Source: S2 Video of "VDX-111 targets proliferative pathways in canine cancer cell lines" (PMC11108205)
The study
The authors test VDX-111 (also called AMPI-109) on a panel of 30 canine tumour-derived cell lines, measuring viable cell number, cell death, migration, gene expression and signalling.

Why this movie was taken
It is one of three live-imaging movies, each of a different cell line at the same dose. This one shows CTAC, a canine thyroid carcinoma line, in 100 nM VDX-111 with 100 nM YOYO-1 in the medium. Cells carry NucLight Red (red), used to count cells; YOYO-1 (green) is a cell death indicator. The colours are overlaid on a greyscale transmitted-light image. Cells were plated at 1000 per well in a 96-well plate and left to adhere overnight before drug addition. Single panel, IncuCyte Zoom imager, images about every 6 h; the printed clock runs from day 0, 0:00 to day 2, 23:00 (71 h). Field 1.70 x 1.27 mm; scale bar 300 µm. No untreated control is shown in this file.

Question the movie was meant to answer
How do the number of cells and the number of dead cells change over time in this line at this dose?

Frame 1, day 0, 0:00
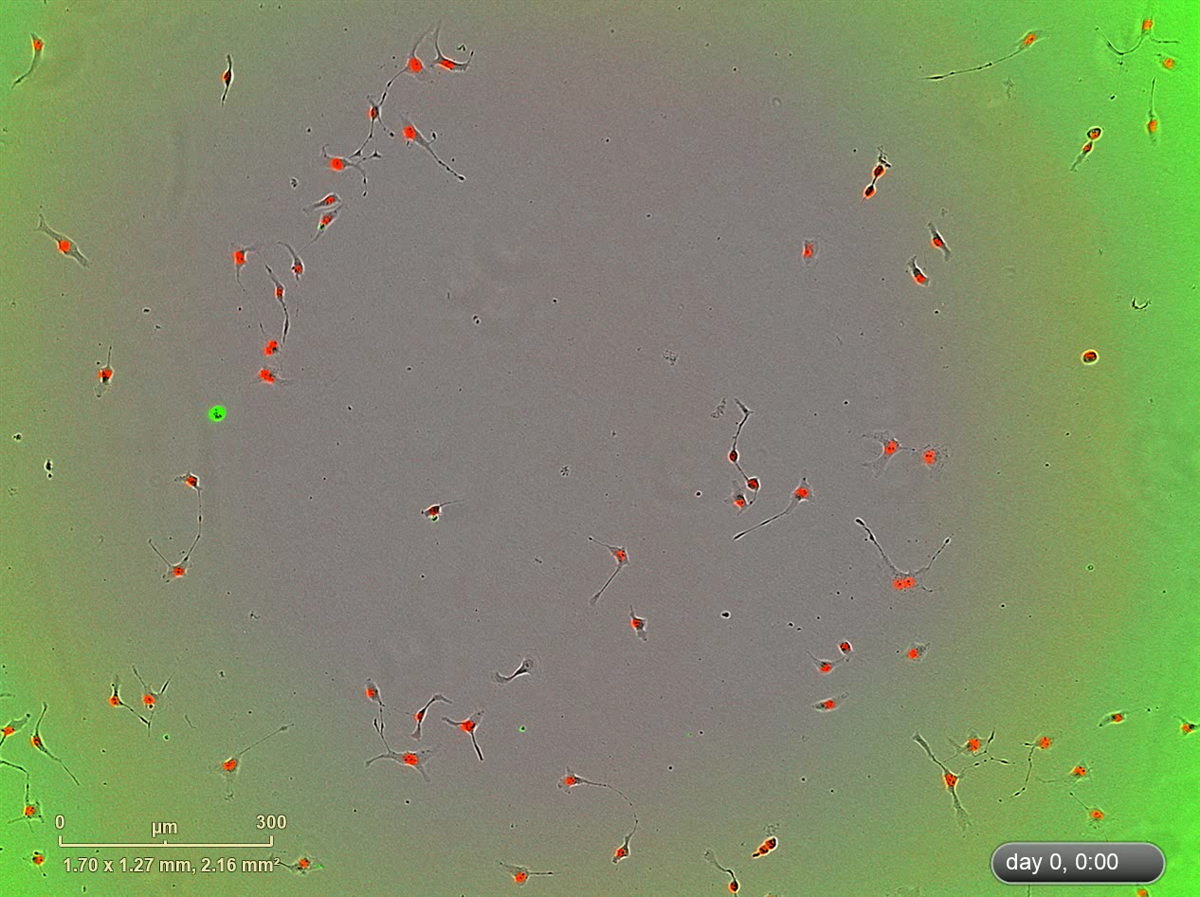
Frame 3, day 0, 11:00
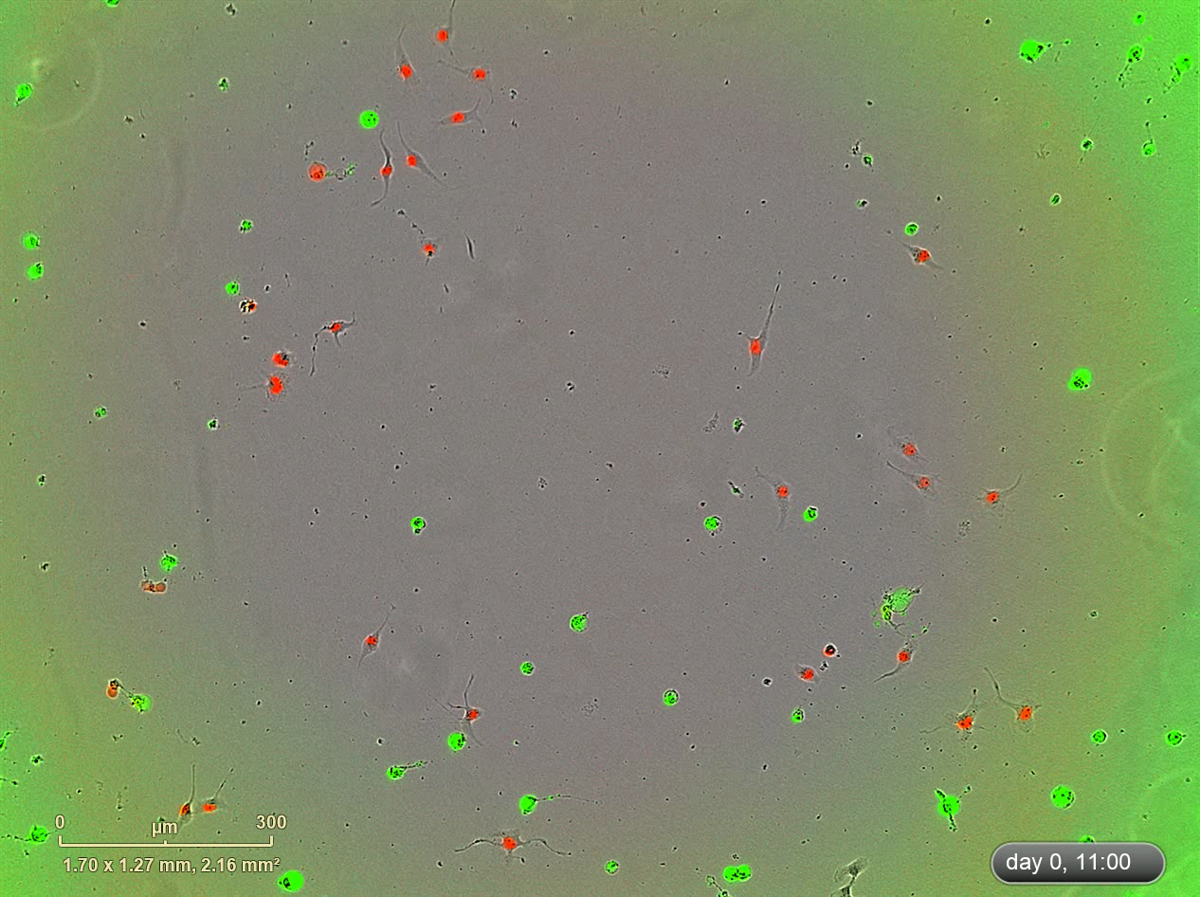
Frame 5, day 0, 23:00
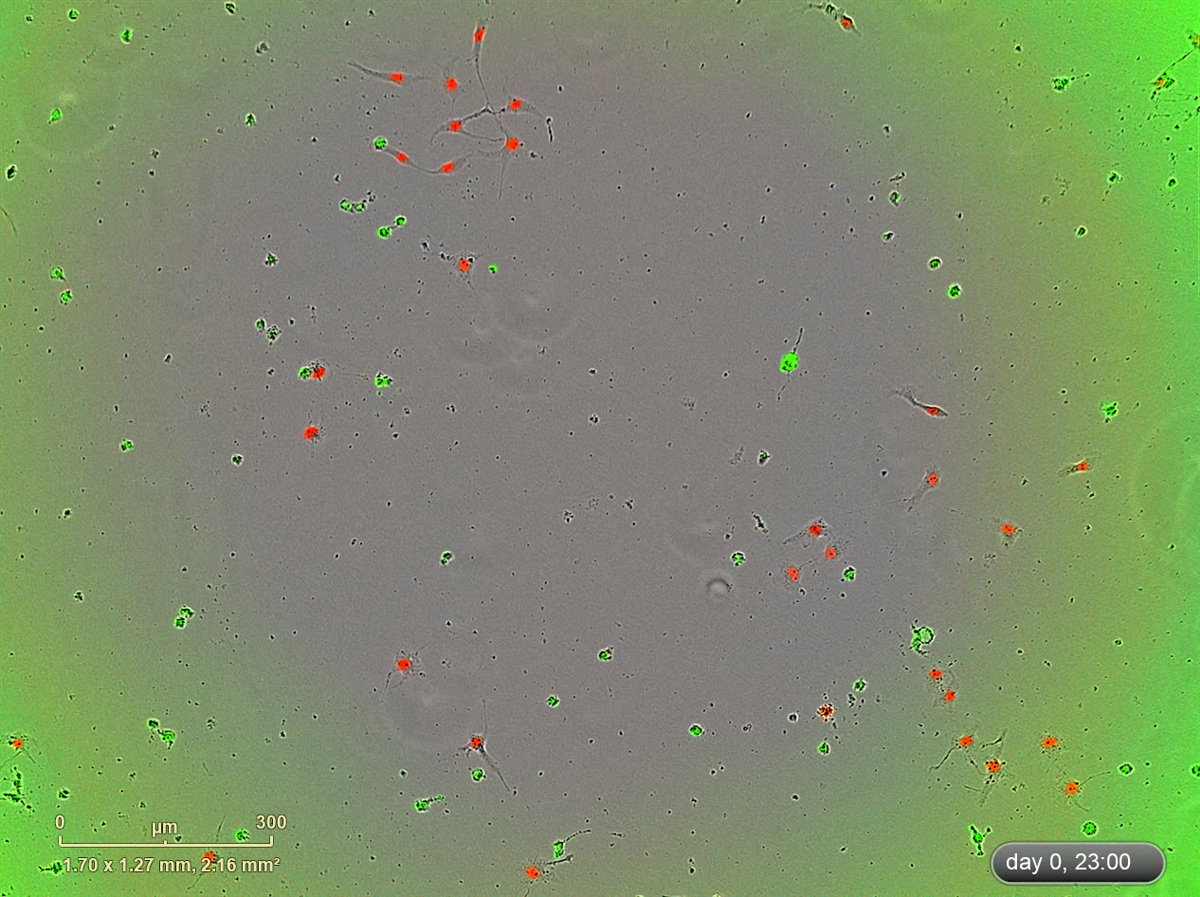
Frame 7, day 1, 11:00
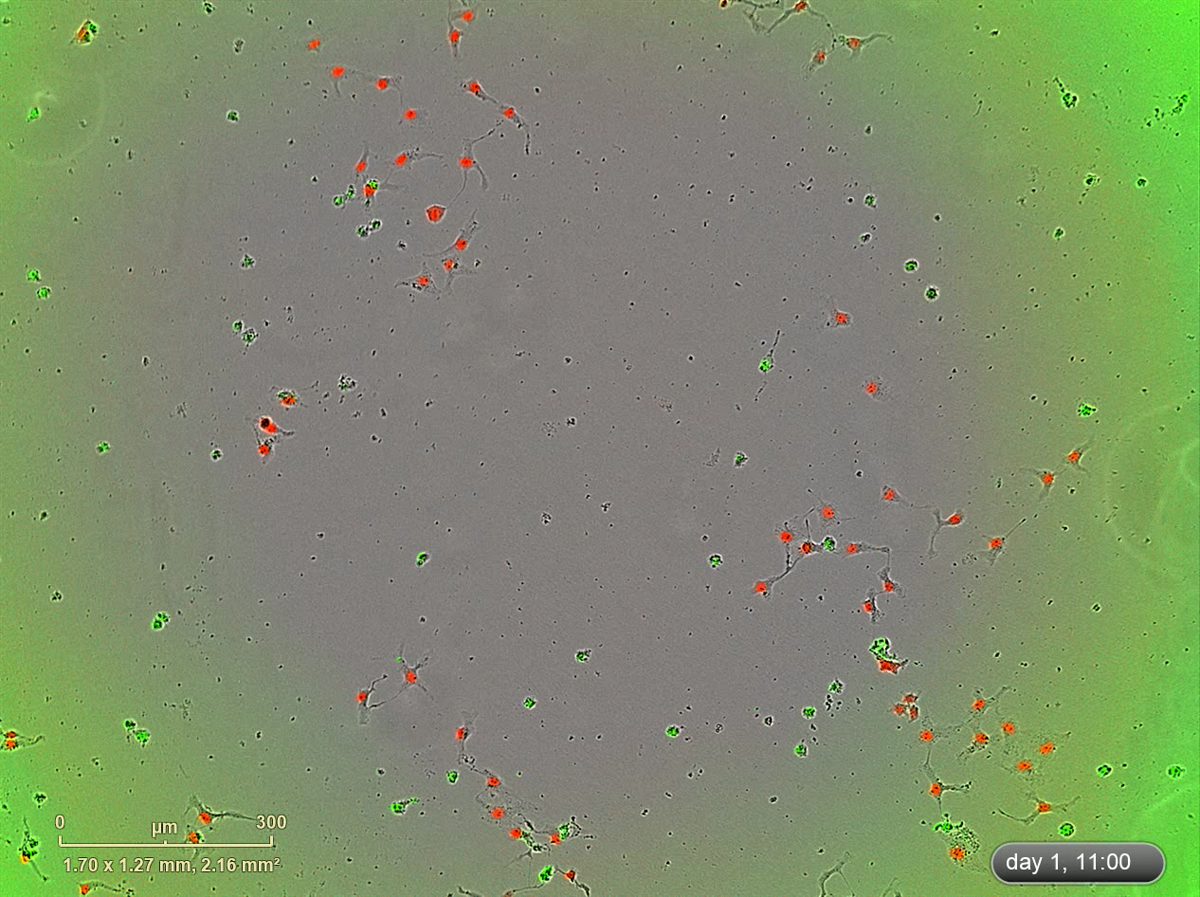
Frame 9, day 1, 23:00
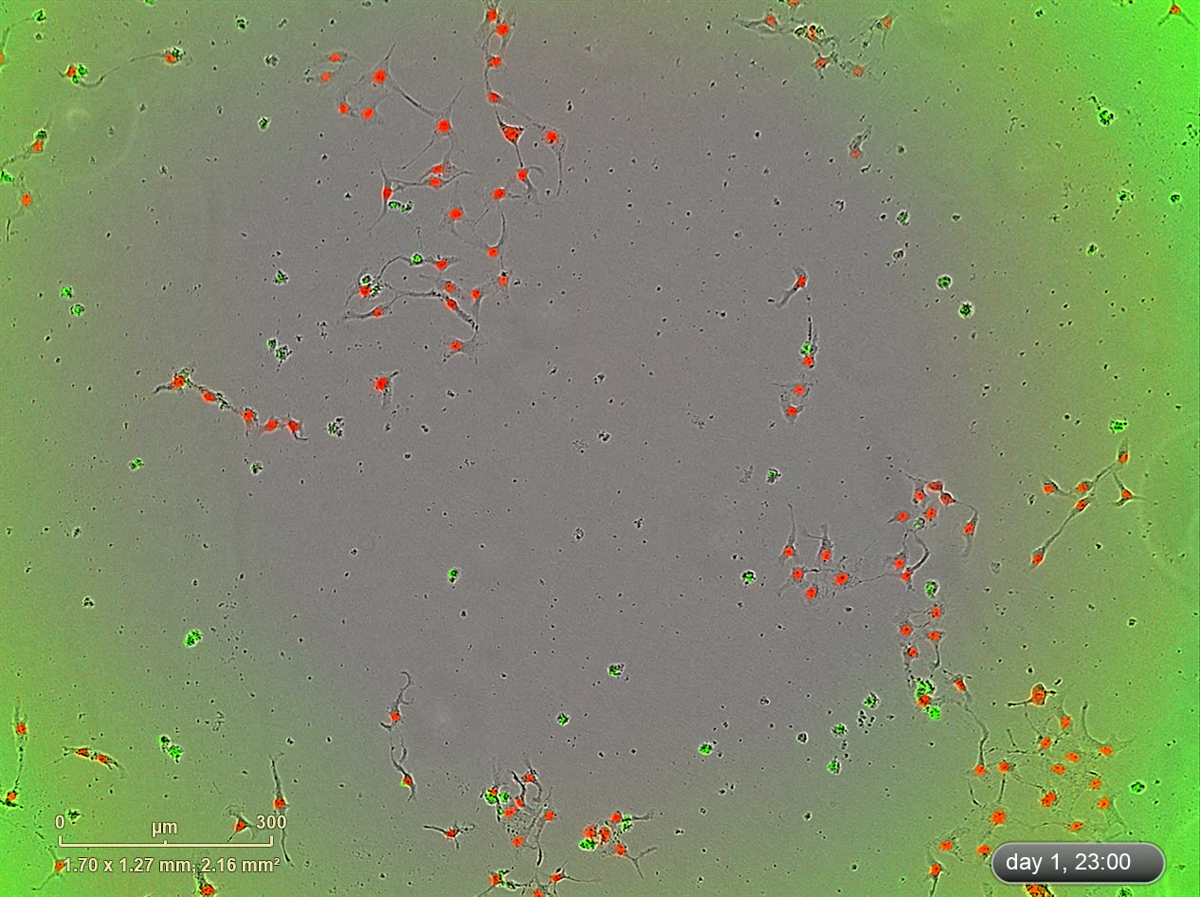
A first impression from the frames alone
A traceable founder pair shows no net increase for about 29 h, then yields a group of three, four and five cells. Seen: two adjacent labelled cells at 0, 5, 11, 17, 23 and 29 h; three labelled cells there at 35 h, about four at 41 h and a file of five at 47 h. The population doubles in about 14.5 h afterwards, and other survivors divide by 17-23 h, so this pair skipped about two cycles and then cycled quickly. Inference: some survivors pass through a transient arrest and release at different times, so the flat count between 11 and 23 h could hide arrest as well as balanced birth and death. Caution: a YOYO-1-positive body appears against the pair at 17 h without a clear parent, so an earlier division followed by death of a daughter is possible.

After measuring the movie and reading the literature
The "paused" cell pair had probably already divided
A pair of drug-treated cancer cells that seemed to wait 29 hours before dividing may well be two new sister cells from 17 hours onward, because by then one of the first two cells appears to have divided and another to have died beside them.

What cannot be tested comes first: images are about 6 h apart, no mitosis is seen, there is no cell-cycle reporter and no vehicle movie of this line. The claim concerns one pair in one movie.

The first reader saw two neighbouring cells stay two for 29 h under 100 nM VDX-111, then become three, four and five, and suggested reversible arrest. The counts hold: two nuclei in 6 of 6 frames to 29 h, then three, four and a file of five. The red-object count afterwards doubles in 14.2 h. What does not hold is that the two cells at 29 h must be the two of time zero.

Between 11 and 17 h, after correction for stage jitter, a new YOYO-1-positive corpse lies 11 px from the upper founder's former place, while the red pair tightens from 29 to 18 px and both nuclei turn dim and diffuse, recovering by 23 h. A nuclear-localised reporter is expected to disperse at mitosis and return afterwards (established knowledge), so newborn sisters may look so. I calibrated this on the rest of the movie: 7 of the 9 other dim pairs have a single parent in the previous frame, 13 of 15 pairs with two nearby candidates are sharp, and 0 of 16 isolated tracked cells turned dim. 

The test also has limits. The focal pair has two candidate parents, so position cannot settle it; the upper founder is as close to a red nucleus (10 px) as to the corpse; 9 of 16 single-parent pairs are sharp; and 4 of 16 cells lying near a corpse are dim as well.

By-eye bookkeeping of neighbouring cells leaves one body too many at 17 h without a division. The economical reading is that one founder divided and another cell, probably the other founder, died: two became three and three became two. The next increase, at 29-35 h, then comes 12-24 h after birth, bracketing the population doubling. I put a division by 17 h at about 0.65, an unbroken arrest of both founders at about 0.15.

The two other movies show different lines and cannot test it. The paper plots averaged counts only, nearly flat early at 100 nM, and reports no substantial cell-cycle change at 72 h, although its S1 Fig has G2/M at 45.1 against 36.7 in control. That a flat count can hide balanced division and death is known from "idling" melanoma populations. 

Seen: the counts, the corpse and the dim nuclei. Inferred: who divided and who died. Untested: any drug effect on cycle length. The pair should not be used as evidence of transient arrest.

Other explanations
1. True arrest of both founders for 29 h (first reader). For: two nuclei at 6 of 6 time points; the dim look can occur beside corpses (4 of 16); upper founder 10 px from a red nucleus at 17 h. Against: needs an outside corpse landing 11 px from the founder and both nuclei dimming together then recovering by 23 h. About 0.15.
2. No division, one founder died and an outside cell moved in. For: neighbours can move about 48 px in 6 h. Against: the one near live neighbour is better matched to the red cell at (396,357) (48 px versus 64 or 82 px to the pair nuclei). About 0.12. It too would break the continuous pair.
3. Focus, exposure or overlay effect. For: 4 of 16 corpse-adjacent cells look dim. Against: other nuclei in frame 4 stay sharp (halo 0.54-0.56); the left nucleus lies about 27 px from the corpse. About 0.08 as the sole cause of the dimness; it would weaken the division evidence without proving arrest.
4. Plating lag or ordinary slow cycling. Not separable from 1: no vehicle movie. Fig 2B gives only population averages.

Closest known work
Nearest: PMC13105065 (passages opened), "idling" melanoma populations whose size stays flat through balanced, non-zero division and death, not quiescence. Same: a flat count can hide turnover. Differs: population level, BRAF inhibitor for 8 days. 
PMC4585873 (passages opened): selinexor-treated cells tracked with FUCCI; some divide first and progeny die or arrest. Differs: dense imaging, survivors stay arrested. 
PMC7055924 (passages opened): time-lapse events of death and inhibited division treated as separate probabilities, because net counts bias drug efficacy. 
PMC12469175 (passages opened): lineage fate correlations in drug persisters. 
PMC6303304 and PMC4941275: search results only. PMC11108205: source, passages opened. 
Left as new: nothing beyond one local example of birth offset by death in this line and drug.

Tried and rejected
Integrated nuclear red as a cell-cycle proxy: display saturates at 255. Low-threshold segmentation: background merged into objects. Whole-field and local registration disagreed at frames 1-2, 12-13 and in dy at 3-4; for 3-4 I used (18,7), checked by eye on old corpses. Halo fraction alone as a division marker: several single faint or dying cells exceed 0.9 and 4 of 16 corpse-adjacent cells reach 0.8, so only the tight matched pair is used. Single-parent test on the focal pair itself: fails, two candidates. Tracking beyond 47 h: incoming cells cannot be assigned. A CTAC doubling time in print was not found; a search on reporter dispersal at mitosis gave only general background.

